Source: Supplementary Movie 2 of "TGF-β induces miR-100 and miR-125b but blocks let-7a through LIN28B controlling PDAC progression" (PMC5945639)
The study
The authors study microRNAs linked to TGF-β signalling in human pancreatic ductal adenocarcinoma cells. They raise or lower the activity of individual microRNAs, including miR-100 and miR-125b, and test cell shape, movement and tumour-related behaviour.

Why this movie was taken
It is one of three scratch-wound movies of S2-007 cells, a human pancreatic cancer line. This one shows clone Z100-3, which stably carries a lentiviral miRZip construct that inhibits miR-100. The companion movies show a control clone (Zc-11) and a miR-125b-inhibited clone (Z125b-5). A confluent cell layer was scratched with a 20 µl pipette tip and washed with PBS to remove debris. Single panel, grey-scale phase contrast, no fluorescent marker shown. Images were taken every 30 min for 24 h after scratching, in a 37 °C chamber; the file has 48 frames. No clock or scale bar is visible in the frames supplied.

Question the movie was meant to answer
How do cells with inhibited miR-100 behave at the edges of a scratch, and what happens to the gap over time?

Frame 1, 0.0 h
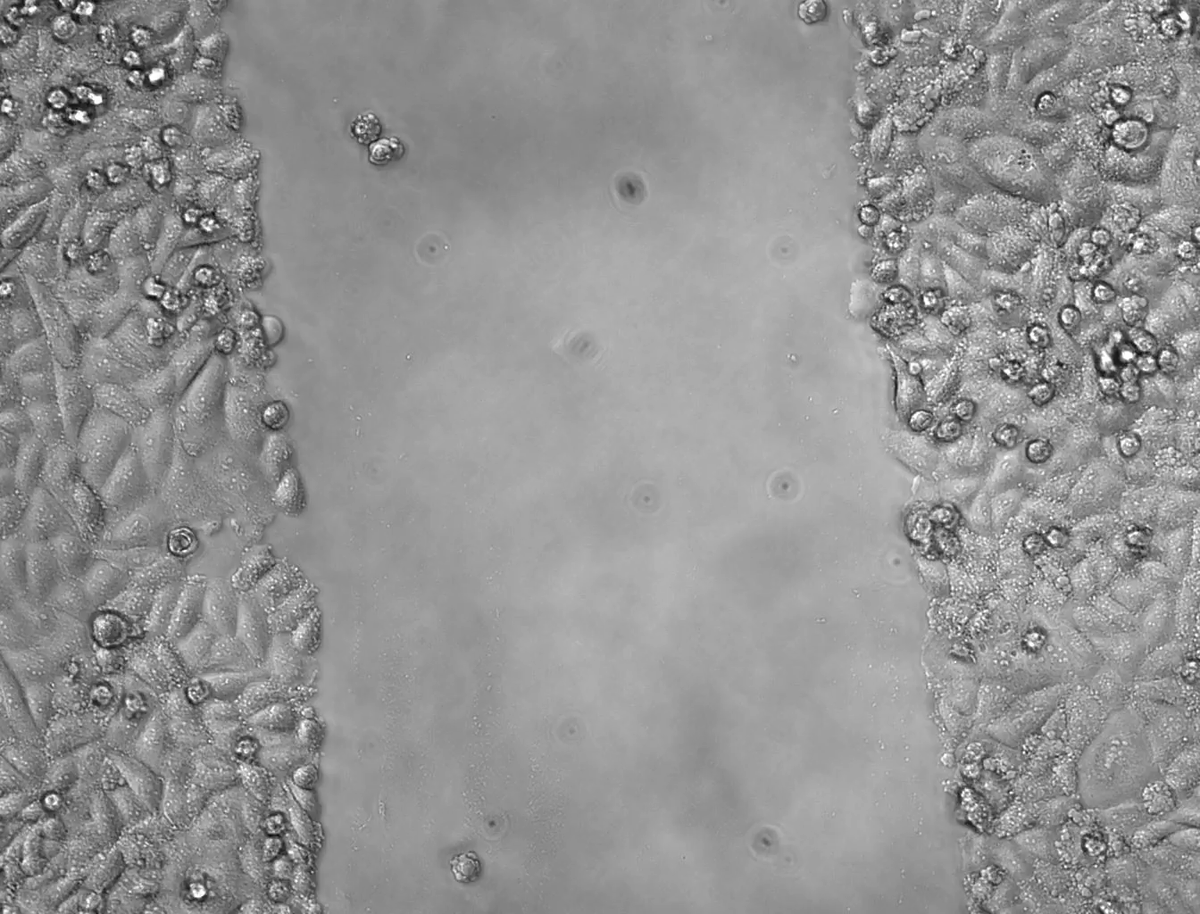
Two sheets of S2-007 pancreatic cancer cells face each other across a strip from which the pipette tip has just torn their neighbours. Within each sheet the cells are packed and mostly polygonal to spindle-shaped, with a few much larger, flatter cells among them, so the line is mixed in shape even at confluence. In other epithelial and carcinoma sheets, losing neighbours frees the edge cells from contact restraint. Rac- and Arp2/3-driven actin then pushes out lamellipodia, new integrin adhesions grip the substrate, and cell-cell junctions determine whether followers are pulled along as a sheet or cells leave singly. This clone has miR-100 inhibited, so messages that miR-100 normally represses should be relieved; the movie tests how the edges advance in that state, though an effect can only be judged against the control clone.

For now the cells have barely responded. The margins are fairly straight, and many edge cells are compact or rounded, probably retracted after being cut. Only a few, mainly on the right margin, bear a thin, pale apron that could be an early lamellipodium or a damage bleb. Round, refractile cells on the sheets may be mitotic, dying or loosely attached. The gap, about half the field wide, holds only a few rounded stragglers.

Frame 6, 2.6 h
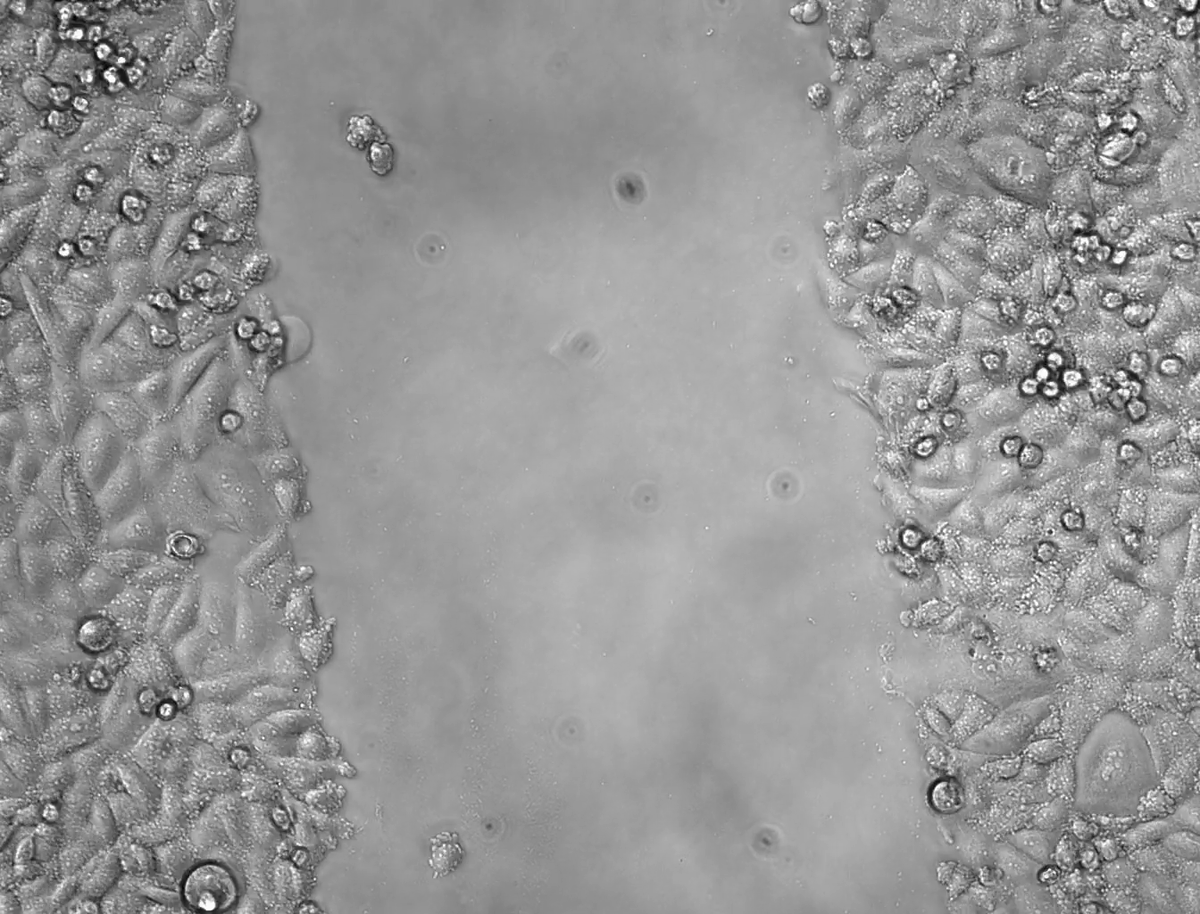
The edge cells have moved from recoil to spreading, and the two sheets are starting to advance as connected fronts. Along the right margin, compact cells flattened within the first half hour and now show thin, pale margins. Rac- and Arp2/3-driven protrusion with new substrate adhesions would explain this, though neither is visible. The right front gains ground along its whole length, about four times as much as the left, which moves mainly in its lower part. The gap has lost only about 6% of its starting area, probably more through edge cells spreading than through bulk sheet movement. No cell clearly migrates out alone, so contacts with followers appear to hold. Fine strands beside the right margin at 2.6 h are probably loose material rather than protrusions: a slender body lay against the margin farther up at 2.0 h and has gone from there.

One smooth dome on the left edge enlarges without flattening, which favours a membrane bleb on a damaged cell over a lamellipodium. In the lower left sheet, a very large flat cell with a refractile body on or in it rounds up between 2.0 and 2.6 h; its smooth outline suggests entry into mitosis, though injury is possible. A blebbed cell on the lower right edge also rounds by 1.5 h. The stragglers remain rounded and contribute nothing to closure.

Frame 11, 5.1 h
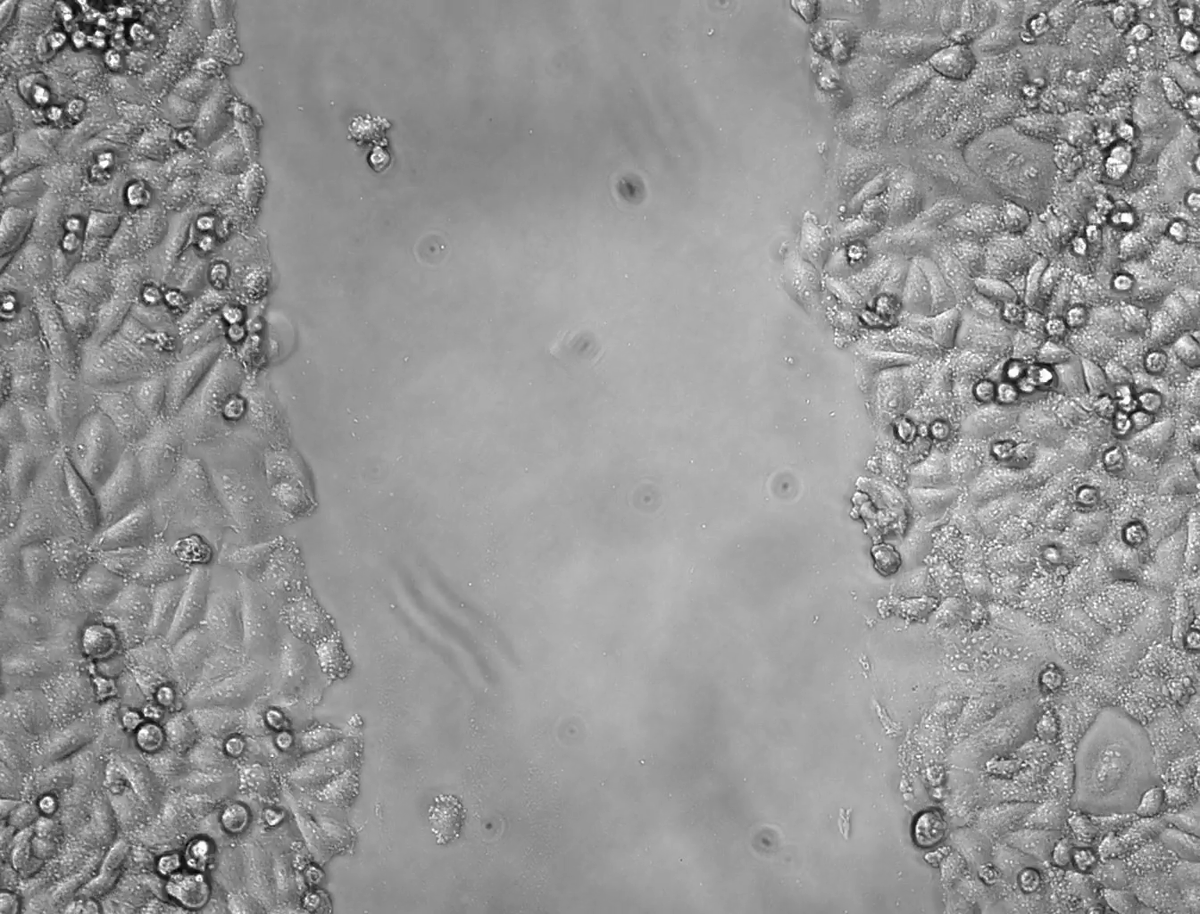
Both fronts keep advancing as continuous sheets, but at less than half the opening pace, mostly because the first few rows of cells spread and crawl while the cells behind them barely move. The very large flat cells within the right sheet stay almost in place as its margin moves forward, so traction is probably concentrated near the edge and has not yet drawn out the deeper rows. The right margin gains most in its middle and lower parts, where thin lamellae, presumably actin-driven, extend ahead of the cell bodies. The left gains mainly in its lower half.

Protrusion is not steady in each cell. On the upper right edge, a granular cell stands out as compact at about 4.1 h, then flattens and elongates over a broad lamella by 5.1 h. The fine strands lower on that edge are gone by 3.6 h without the front reaching their tips, as expected of loose material. No cell breaks away.

The giant round cell at lower left stays smooth until 4.1 h and by 4.6 h has given way to several unequal bodies. That sequence fits a delayed, multipolar mitosis better than simple collapse; multipolar mitoses in other cancer cells are often prolonged (PMC2289843). Death, or release of cells lying on it, remains possible. Near the left edge an ordinary-sized cell rounds by 3.1 h and is two by 4.6 h, so the sheet is dividing already. The left-edge dome has faded and shrunk by 5.1 h without becoming a leading lamella.

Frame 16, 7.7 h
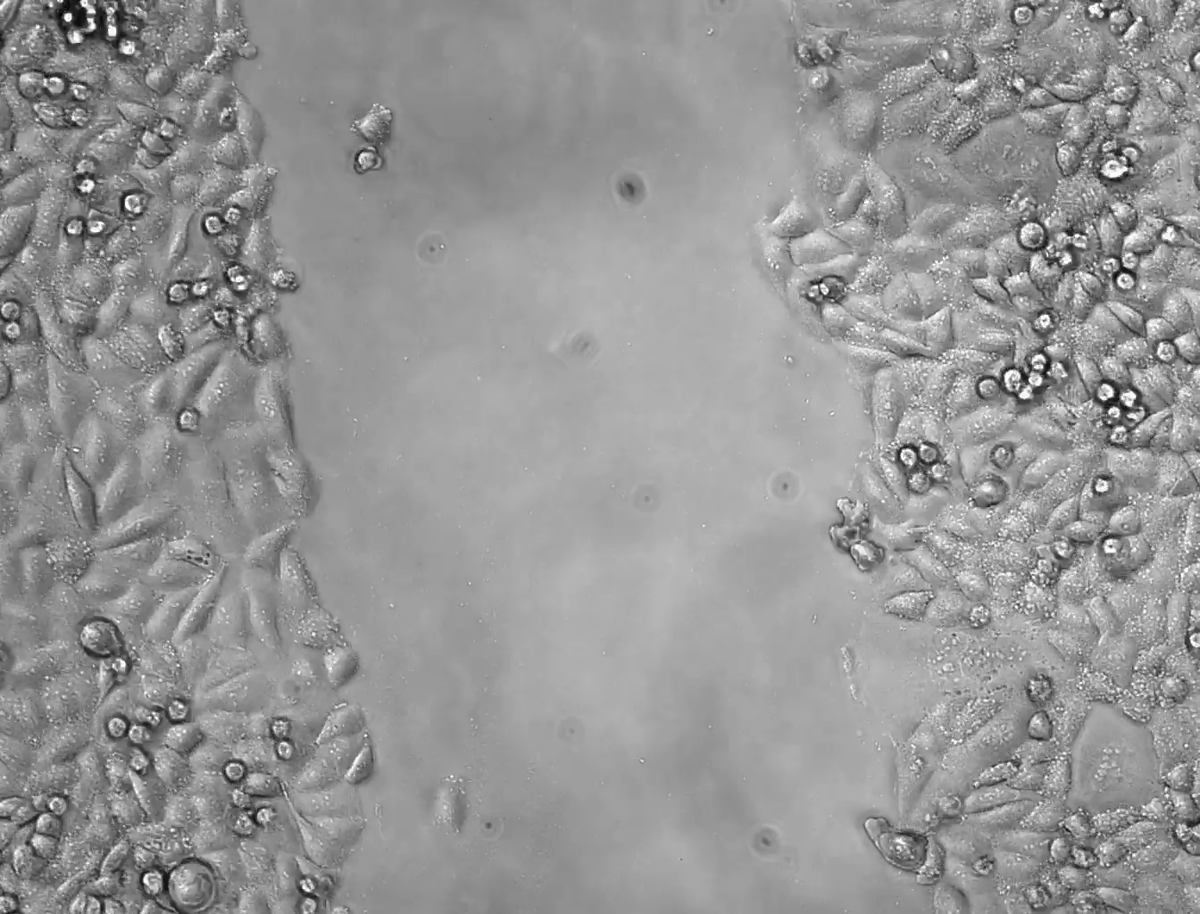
The fronts are still closing as cohesive sheets, but advance is now strongest in one part of the right edge. There, a bulge in the upper half becomes a blunt lobe: slender marginal cells of 5.6 h have given way by 7.1 h to broader, angular cells with a thin lamella at the tip. The cells behind stay packed against it, suggesting that local protrusion pulls on followers through intact junctions. At the lower right edge, the cell that had rounded by 1.5 h pushes out a broad, smooth lobe from 6.1 h, so it is alive and attaching again. Elsewhere on the right and along most of the left, the margin gains little. Some left-edge cells lie lengthwise along the margin while others, lower down, point into the gap, so polarity toward the wound is patchy.

The refractile clump on the middle right edge shifts outward without spreading, so it is probably damaged cells carried by the sheet. Nearby round cells regroup; division is possible but not resolved.

Among the bodies left by the giant cell at lower left, the largest is a wide disc with a thin rim by 7.7 h. It appears to be spreading, which supports survival of at least one product. The lower straggler becomes narrower and smoother, but hardly moves.

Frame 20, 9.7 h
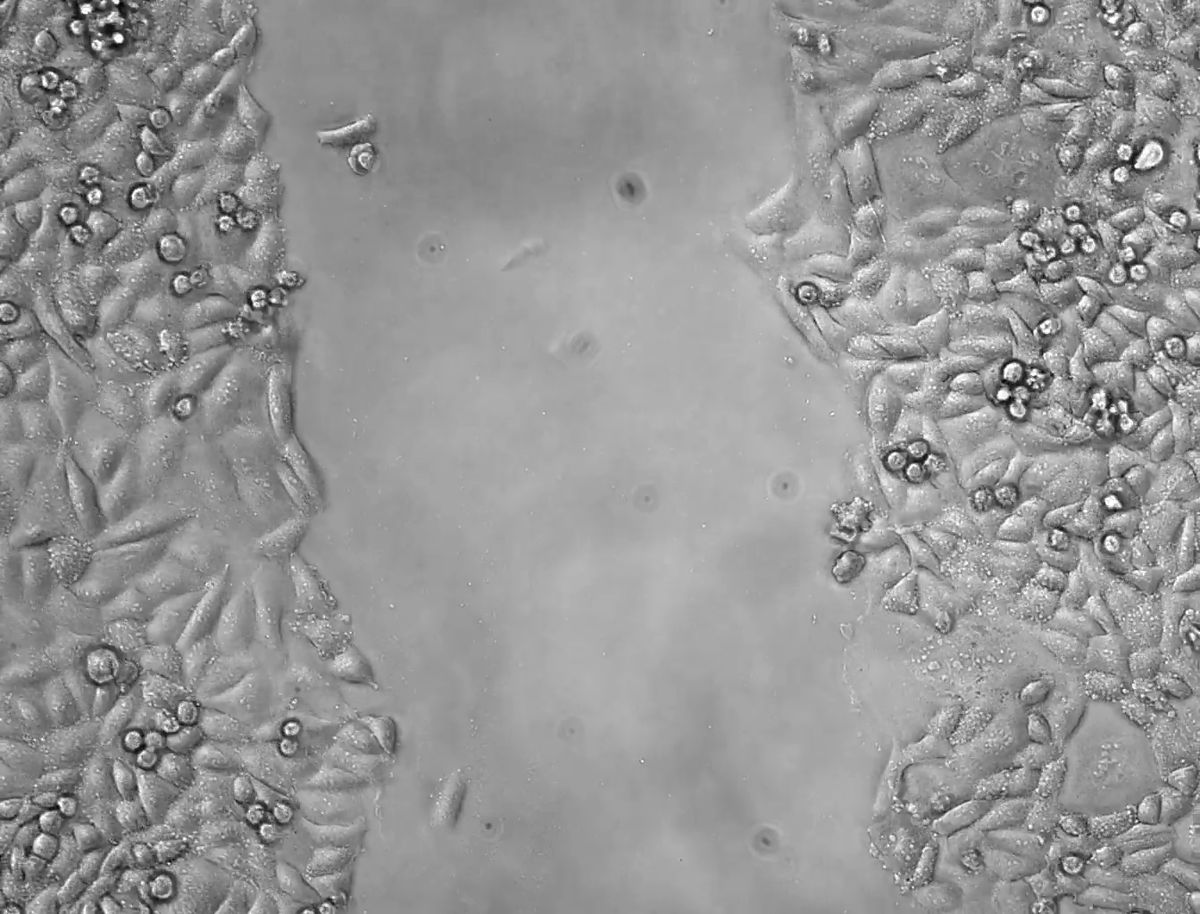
The sheets keep closing slowly as their leading cells polarise. At the tip of the right lobe, the blunt group sharpens into one broad, triangular cell aimed into the gap. Slender cells now lie along the lobe's lower flank, perhaps stretched by tension along that curved margin. At the lower right edge, a refractile, compact cell flattens between 8.7 and 9.2 h, so recruitment of poorly attached edge cells continues. The lower left edge also gains ground, with pointed cells, while higher up cells still lie along the margin.

The sheet is also proliferating: in the right sheet, a cell rounds fully by 8.2 h and is replaced by two smaller round cells by 8.7 h, most likely mitosis.

From 8.2 h, a slender body crosses the gap from near the right lobe, turning with its path. It may be a fast single cell, though passive drift is possible and its origin is unseen. The upper straggler elongates by 9.2 h, showing that it can polarise, with little travel so far.

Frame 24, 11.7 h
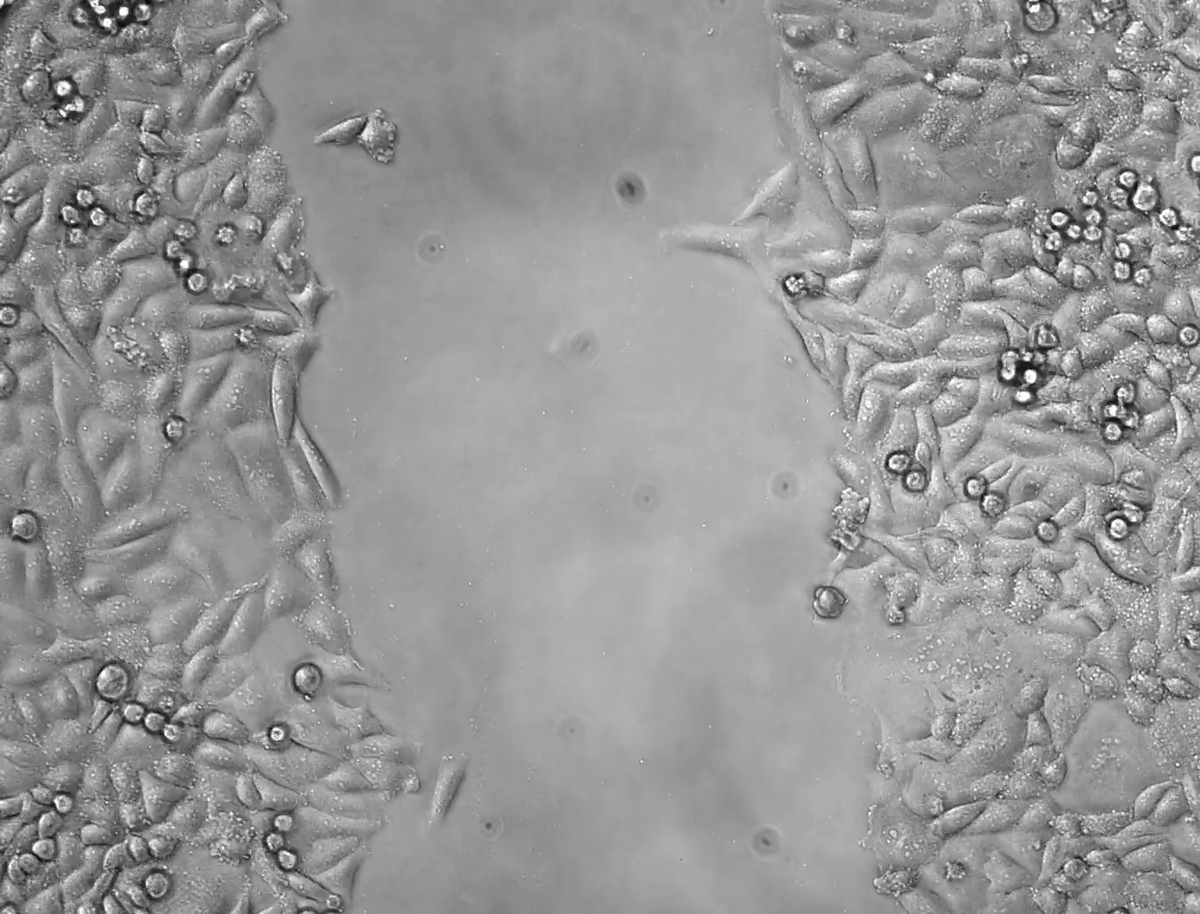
A leader-like cell has now emerged from the right lobe, the clearest sign so far of strong front-rear polarity in this clone. A process appears just below the triangular tip cell at 10.2 h, and by 11.7 h it has become a long, slender cell reaching well ahead of the lobe, its rear still touching its neighbours. Followers along the lower flank have become more elongated toward it, consistent with tension passing through junctions. The lower right margin gains little.

The left front gains more evenly: spiky protrusions appear on its upper edge, and the lower edge closes on the lower straggler. Of the upper stragglers, the round one spreads into a ruffled cell by 11.2 h, so it is viable and adhesive.

A lower-left cell rounds by 10.7 h, possibly entering mitosis, but has not divided.

The slender body crosses to the left margin by 10.7 h, several lengths per hour, then is indistinguishable. That is fast for a crawling carcinoma cell, but drift remains possible.

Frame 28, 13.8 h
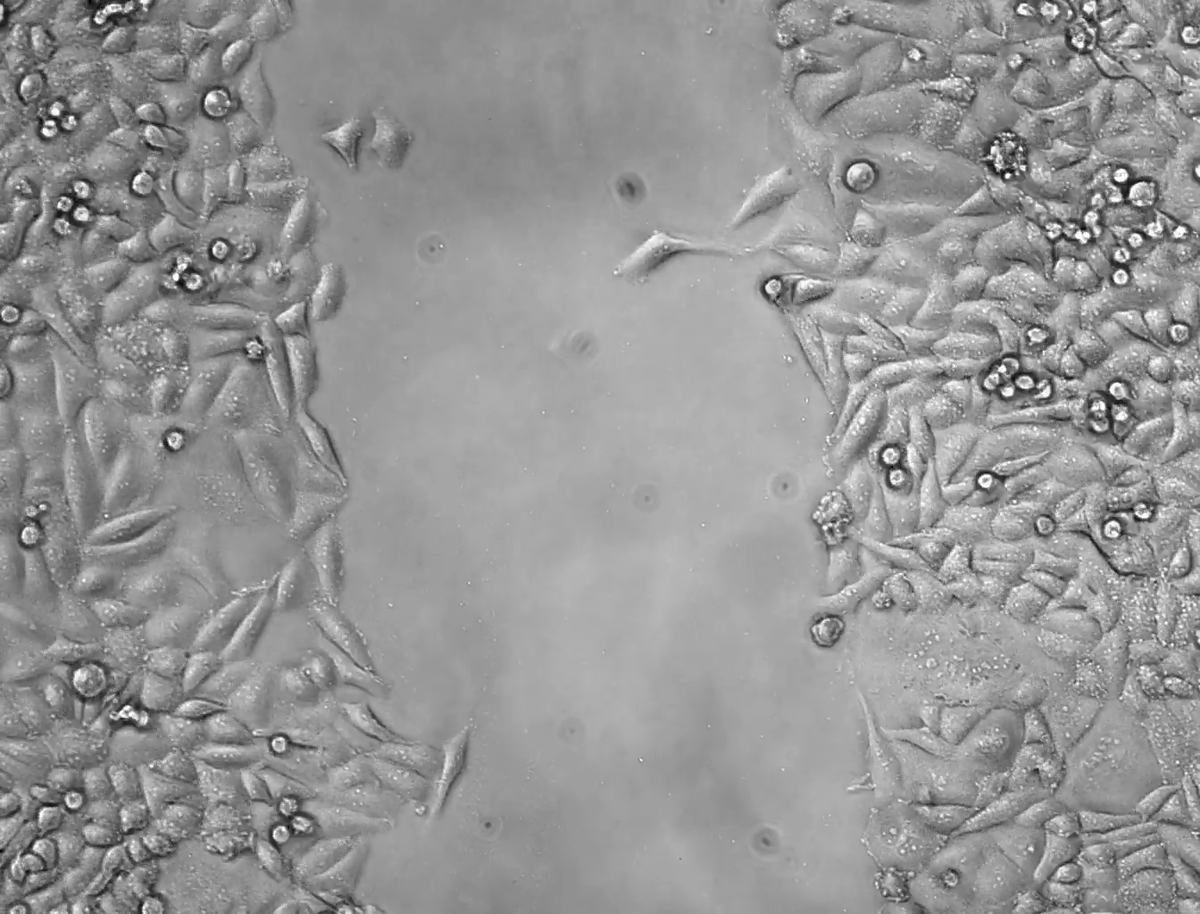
The right-edge leader pulls off its sheet and then touches it again. At 12.3 h its rear still reaches the lobe by a thin tail. By 12.8 h the tail has gone, the cell is short and blunt-backed, and a narrow clear space separates it from the lobe, probably because contraction overcame its last rear adhesion or junction. It does not simply leave: by 13.3 h it has grown a new process backward while broadening toward the gap, and at 13.8 h that long, thin process meets the tip of a follower. Contact is therefore being remade, or a strand too thin to resolve persisted. The former tip cell beside it becomes spindle-shaped, with less contact, so cohesion is loosening here while most of the right margin gains little. On the left, the lower front meets the straggler, now a pointed spindle. Both upper stragglers are spread, yet barely travel.

In the right sheet, a very large flat cell collapses between 12.8 and 13.3 h into a granular, blebbed ball, most likely dying, and neighbours extend into its space. Beside it, a cell rounds smoothly by 13.8 h, probably entering mitosis. The rounded cell near the lower left edge loses its round form by 12.3 h, apparently giving two smaller cells, which supports division.

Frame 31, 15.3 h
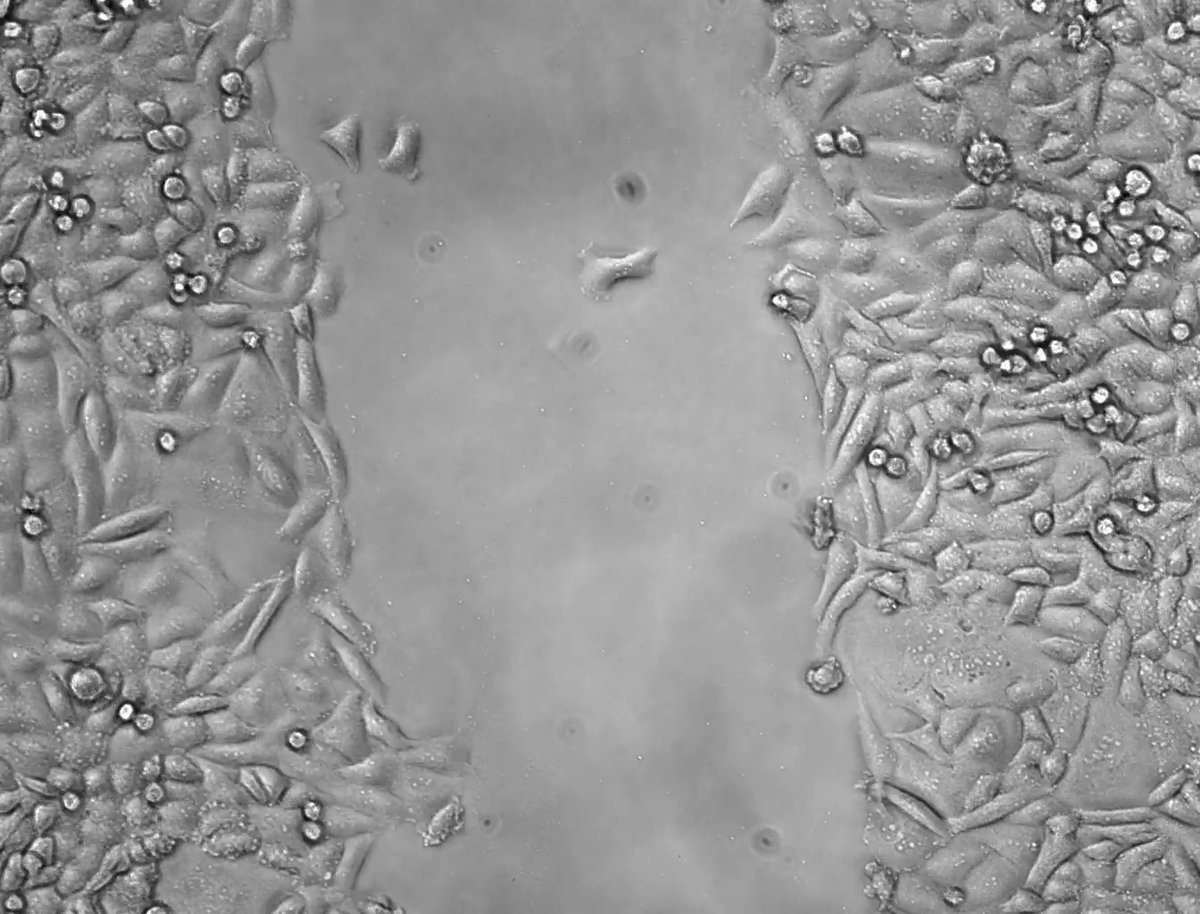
The right-edge leader has broken away a second time and become a single migrating cell. The process joining it to the follower's tip still holds at 14.3 h but is gone by 14.8 h, when the cell has drawn into a compact, broad shape, as expected when actomyosin contraction overcomes a rear adhesion or a remade junction. By 15.3 h it is elongated again, with a ruffled end toward the gap and a blunt process behind, but has gained little ground since release. Its former follower broadens beside the lobe without pursuing it, so the escape has not drawn out a chain.

The lower left front extends a wide, thin lamella by 14.8 h. The spindle straggler there either joins it or contracts into the compact, granular cell below; I cannot tell which. Most other margins barely move.

Proliferation continues: the round right-sheet cell divides by 14.8 h, confirming mitosis. A deeper cell rounds by 14.8 h and yields two by 15.3 h, and an upper-left cell also divides. The collapsed giant cell stays blebbed, supporting death.

